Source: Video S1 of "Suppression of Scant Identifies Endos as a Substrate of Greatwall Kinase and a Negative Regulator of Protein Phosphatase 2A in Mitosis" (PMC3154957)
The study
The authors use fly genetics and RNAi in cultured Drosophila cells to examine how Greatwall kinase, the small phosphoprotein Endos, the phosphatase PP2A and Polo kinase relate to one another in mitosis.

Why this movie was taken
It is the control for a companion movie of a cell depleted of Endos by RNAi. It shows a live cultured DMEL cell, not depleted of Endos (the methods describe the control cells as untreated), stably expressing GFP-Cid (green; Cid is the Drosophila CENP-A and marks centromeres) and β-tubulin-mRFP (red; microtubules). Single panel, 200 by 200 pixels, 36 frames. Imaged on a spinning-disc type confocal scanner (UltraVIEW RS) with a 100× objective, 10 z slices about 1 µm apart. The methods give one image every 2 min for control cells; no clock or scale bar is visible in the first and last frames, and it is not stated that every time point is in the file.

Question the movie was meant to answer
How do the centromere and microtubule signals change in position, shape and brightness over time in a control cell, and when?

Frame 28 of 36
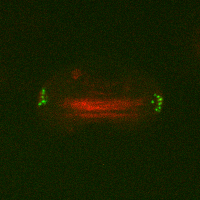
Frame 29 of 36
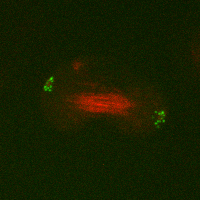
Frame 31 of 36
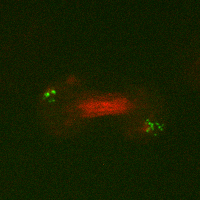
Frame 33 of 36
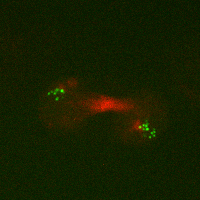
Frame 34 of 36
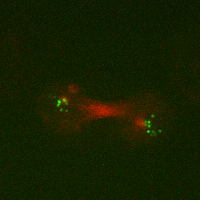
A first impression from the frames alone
Tubulin foci move from behind the chromosomes to face the midzone, one daughter before the other. Seen: poles lie behind the centromeres in frames 26-27. A tubulin patch sits on the midzone-facing side of one group by frame 31 and beside the other clearly by about frames 34-36. In frames 35-36 one patch also shifts around its centromere group while the near end of the arched midzone curves toward it. Established: in some mammalian cells a centriole moves toward the intercellular bridge late in division. Inference: the centrosomes may migrate around the reforming nuclei, or the nuclei may rotate. A similar move in fly cells would be worth describing. Projection and lack of a centrosome marker limit this.

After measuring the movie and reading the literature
Spindle poles swing inward as fly cells divide
In one dividing cultured fly cell, the bright microtubule spot behind each separated chromosome group dims and then brightens beside one group and on the inner face of the other, a few minutes apart, which resembles a known movement of centrosomes around new nuclei but was not tested with a centrosome marker.

Untested first: no centriole or envelope marker, no z data and no perturbation exist here, so the cause of the movement is open, and the count is one control cell with two daughters.

In late anaphase each pole sits behind its centromeres. Over the next frames both polar tubulin spots dim, then recover as asters, and their place relative to the centromeres changes. Along the direction to the midzone, the right spot goes from 2-3 pixels behind the centromere centroid (frames 27-28) to 5-10 pixels in front of it (frames 30-36). The left goes from 2 behind, to level in frames 29-32, to 2-5 in front from frame 33. So 2 of 2 spots leave the outer side, about 4-6 minutes apart. Only 1 of 2 squarely faces the midzone, in frames 31-34; the left stays 59-72 degrees off axis from frame 33, and the right is again 54-59 degrees off at the end.

The weak point is frames 29-30, when the right spot is barely above its surroundings; that it is the same structure is inferred. The left spot is visible throughout. Repeated frames, saturation and channel bleed do not explain the spots.

The best reading is that these are centrosomes and that their position relative to the chromosomes truly changes. Whether the centrosome travels round the new nucleus or the nucleus turns with it is undecided: bright centromeres stay beside the spot and the midzone bends in frames 35-36, which fits turning; the right spot changes side while the midzone is nearly straight, which fits migration or a tilt in z. Nothing here shows attraction by the midzone.

Video S2 does not clearly repeat it. In the main Endos-depleted cell 0 of 2 daughters show it; the foci measured in frames 37-38 are 120-155 degrees from the sister direction, though the lower one in frame 38 fell outside the measured area. In a neighbouring cell one edge-cut daughter is suggestive in frames 11-12 and contrary in frames 7-9; the other shows no focus.

The paper prints the endpoint: the 64 min panel of Fig 2B is frame 36, uncommented. The text read concerns prometaphase length and centromere scatter. Movement of centrioles along the new nuclear envelope toward the bridge is established in mammalian cells, and one-before-the-other movement is reported in human cells. I found no description for cultured fly cells, but earlier S2 movies and figures were not viewed. It is a plausible fly example of a known behaviour, of modest interest.

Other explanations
1. Nucleus and centrosome turn together as the cell and midzone bend (about 40% as a major contributor; compatible with the best explanation). FOR: bright Cid spots stay next to the focus in frames 32-36; the right focus's turn from 2 to 54-59 degrees coincides with midzone bending in frames 35-36. AGAINST: the right focus changes side in frames 28-31, when the midzone is still nearly straight. Not separable without a nuclear marker.
2. Projection or tilt of the chromatin disc (about 15%). FOR: focus and centroid coincide at frame 29; z is collapsed. AGAINST: the 8-10 px inner offset on the right needs a large real tilt.
3. The old pole fades and a new non-centrosomal focus forms elsewhere (about 12%). FOR: right focus near surrounding level in frames 29-30. AGAINST: left focus is continuous; one focus per daughter.
4. Debris or bleed-through (under 3%). AGAINST: the debris blob is separate; red-only area is present.
5. Attraction of the centrosome by the midzone or bridge: cannot tell; not tested.

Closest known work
NEAREST: PMC2893098 (Jonsdottir 2010; opened, passages): in HeLa, MCF 10A and mouse KP-7.7 cells, centrioles leave the pole and migrate along the new nuclear envelope in 44-75% of cells, usually toward the bridge. Same: stage, direction, variation between daughters. Differs: mammalian, centrin marker, 10 min sampling over hours.
PMC8933627 (2022; opened, passages and results): most human cells move both centrosomes toward the bridge, one before the other; oldest preferred in 80% of HeLa and 61.5% of zebrafish cells. Same: inward move, asynchrony. Differs: species, marker, age known.
PMC1894651 (Polo::GFP in S2 cells, 2007; text opened): live fly cells through cytokinesis; the passages read do not describe telophase centrosome position; its figures and movies were not viewed and could contain the motion.
PMC6162459 (review; opened, passages): nothing on this in cultured cells in the passages returned. PMC4533225 and PMC4042853 (keyword checks): nothing relevant.
Rebollo 2007 and Rusan & Peifer 2007 (fly neuroblast centrosome migration) are cited in a check, not opened.
LEFT AS NEW: only a possible example in one cultured fly cell.

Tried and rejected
Debris blob, saturation, repeated frames, bleed-through: rejected. Automated grouping failed in frame 25 and partly in 26; replaced by seeded tracking and repeated against the midzone centroid. Video S2 neighbour: lower daughter cut by the edge; peak positions put the focus on the bridge side of visible Cid in frames 11-12 but on the far side in frames 7-9, and among the Cid spots in frames 14-16, so it is weak. Dependence on Endos: dropped; one abnormal cell, 5 min intervals, and the neighbour is in the same RNAi culture.

